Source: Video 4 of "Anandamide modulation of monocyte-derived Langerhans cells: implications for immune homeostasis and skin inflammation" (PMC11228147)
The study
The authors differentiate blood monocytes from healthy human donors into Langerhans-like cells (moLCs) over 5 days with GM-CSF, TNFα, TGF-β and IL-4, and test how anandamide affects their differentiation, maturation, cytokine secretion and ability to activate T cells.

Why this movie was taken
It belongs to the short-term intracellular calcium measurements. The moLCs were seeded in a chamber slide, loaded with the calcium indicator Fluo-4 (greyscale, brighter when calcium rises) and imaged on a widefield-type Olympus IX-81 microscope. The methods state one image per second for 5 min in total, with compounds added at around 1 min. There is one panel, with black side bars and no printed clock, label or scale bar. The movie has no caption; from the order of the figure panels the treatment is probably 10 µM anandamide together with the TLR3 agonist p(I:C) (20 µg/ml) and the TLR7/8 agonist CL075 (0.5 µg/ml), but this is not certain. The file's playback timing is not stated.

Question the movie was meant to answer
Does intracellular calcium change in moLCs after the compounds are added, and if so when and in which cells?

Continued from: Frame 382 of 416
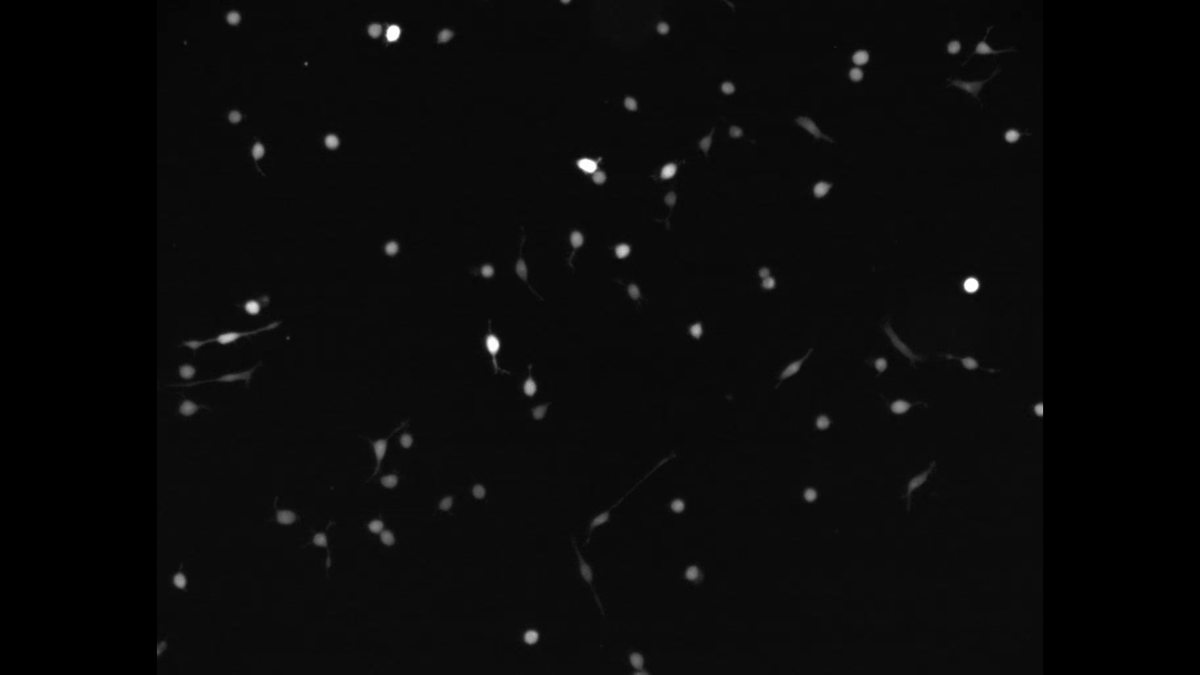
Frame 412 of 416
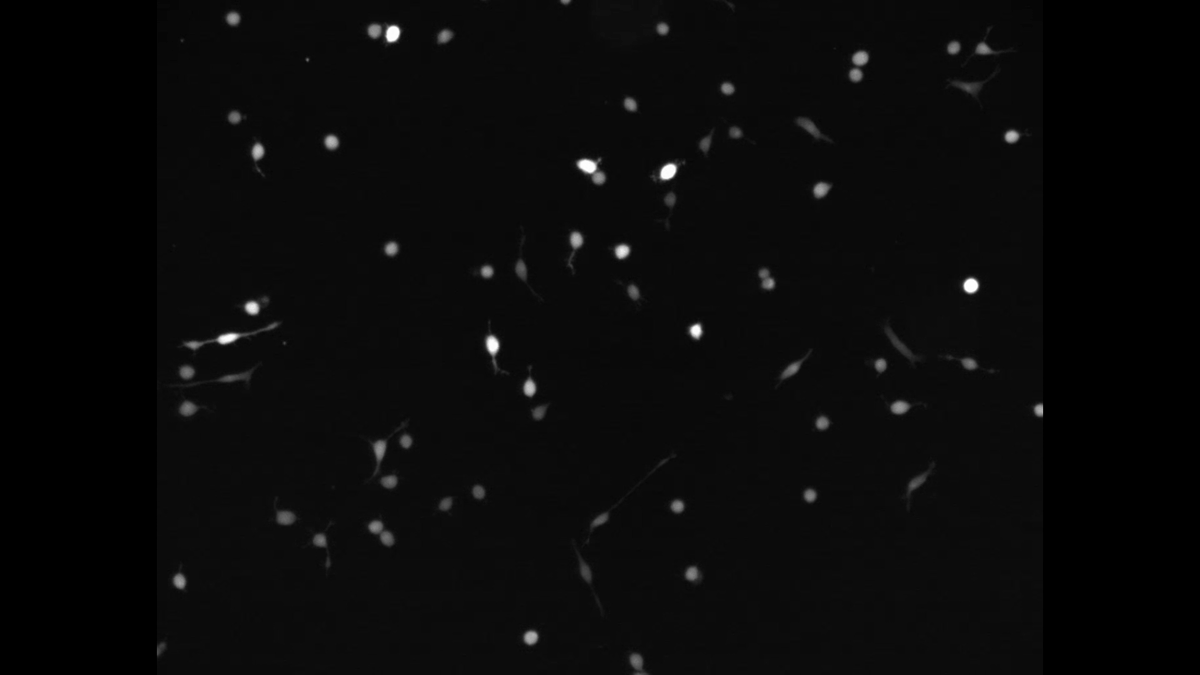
Three more moLCs complete the change from slow creep to strong calcium elevation, making seven that are at least doubled among about 65 attached cells. The oval cell near the fourth responder climbs from twice its start to near clipping by about frame 397, and its fine processes light up. The long spindle cell steepens after about 385 and roughly doubles, body and processes together. The compact cell near the centre rises throughout, from about 1.9 to 3.2 times its start, fastest after 397.

Behind them lies a graded group. A second compact cell near the centre is about 90% up, and the round cell beside the spindle, a branched cell, two process-bearing cells and others are about 40 to 75% up and mostly still rising. Over a quarter of cells exceed 30%, yet several are unchanged. Spindle, oval, compact and branched cells all take part, so spreading does not protect a cell, and the partner touching the fourth responder stays at baseline, so a locally spreading signal remains unlikely.

The fourth responder's edge dims slightly after about 390, as the earliest did after their peaks. Accumulating recruitment suits slow compound build-up or progressive stress, including light or dye toxicity, which matched controls could separate.

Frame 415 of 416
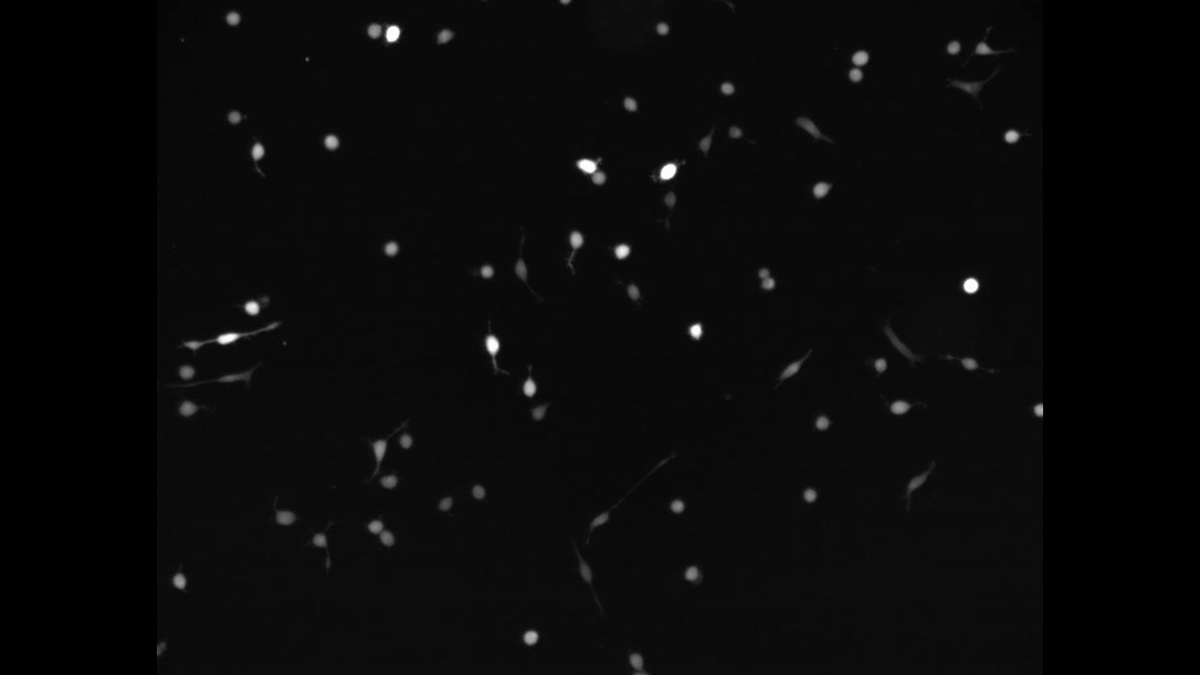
The moLCs do not visibly change calcium state over these last three frames. The seven strong responders keep high Fluo-4 signal, the partner touching the fourth stays at baseline, and the graded group behind them continues its slow drift. The compact cell near the centre, now more than three times its start, is slowing, but three frames cannot show whether it has reached a plateau.

The movie therefore ends with calcium strongly raised in a growing minority, modestly raised in many others and unchanged in several. No strong responder has returned to baseline, although the process-bearing one has lost about a third of its peak signal in its unclipped processes. Pumping may be regaining some ground there, or dye may be leaking out or bleaching; outlines and processes persist, so gross rupture is unlikely. The late, scattered onsets argue against prompt activation of the whole population. They do not show whether anandamide, the TLR agonists or imaging stress is responsible; that needs vehicle and single-compound controls, and calcium-free medium would test whether the rise depends on entry.

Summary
Monocyte-derived Langerhans-like cells keep resting calcium low by pumping it out or into stores; receptors, channels or membrane damage can raise it, which Fluo-4 reports. At frame 35 three round cells without visible processes vanished together as moving bodies streaked past, probably swept off when the compounds were added.

There was no prompt shared response. One cell of a closely apposed pair began to creep up soon after the flow and was about 35% above its start by frame 160. It, an isolated round cell and a process-bearing cell then rose steeply by frame 213, a fourth cell between about 340 and 370, and three more by 412. Behind these seven lay a gradient: at frame 412, 12 of 65 attached cells were more than 50% up and 28 more than 20%, the typical cell was up by about 16%, and several had not changed.

No strong responder returned to baseline, but the process-bearing one lost about a third of its peak signal in its unclipped processes. This fits sustained entry or failing extrusion starting independently in each cell, followed by partial clearance, dye loss or bleaching.

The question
Partly answered. Calcium rises after the probable addition, slowly and at scattered times. It rises strongly in seven of 65 cells and weakly in many more. The first three are clear at frame 318, the fourth at 380, and all seven at 415. Round, oval, compact, spindle and process-bearing cells respond, so shape does not predict the response.

The delay in seconds is uncertain. The file holds about 195 distinct images, each shown two or three times, and the flow comes near image 18. At one image per second the first steep climbs begin roughly 70 seconds later; over five minutes, nearly two minutes later. Neither interval puts the flow at the stated one minute.

The cause is not settled. In the study's Video 3, laid out alike and with a fluid disturbance at the same point, only one of 116 cells rose by more than 50% and the typical cell by 2%; Video 2 resembled this movie, with seven of 73 and 12%. In Video 1 none of 107 rose by more than 50%, though the typical cell rose by 8%. Illumination alone is therefore a less likely cause if exposures matched, but these treatments are not labelled and no identified vehicle control could be compared.

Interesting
Strong responses have a long shallow foot, a steep climb and then lasting elevation. This could mean self-amplifying entry, overwhelmed pumps or early membrane injury. I am confident of the shape but unsure of the cause; clipping hides peak levels. In TRPV1-expressing COS-7 cells anandamide evokes calcium responses that decay more slowly than capsaicin's [PMC5478686], so TRPV1 is a candidate. Calcium-free medium, TRPV1 or store-operated channel blockers, and propidium iodide would help separate these.

The partner touching the fourth responder stayed at baseline, and the first pair's partner rose only as much as a typical cell. This suggests weak calcium coupling and differing thresholds, perhaps from variable differentiation. I am fairly sure of the observation, but two pairs are few. Staining the same cells afterwards for CD1a, langerin and TRPV1, and raising calcium in single cells by uncaging, would test it.

Strong climbs become more frequent late, with three completed between frames 382 and 412 after long slow rises. Slow compound build-up or cumulative stress could explain this. Confidence is low with seven events. Longer recordings with vehicle, single compounds and varied light dose would tell.

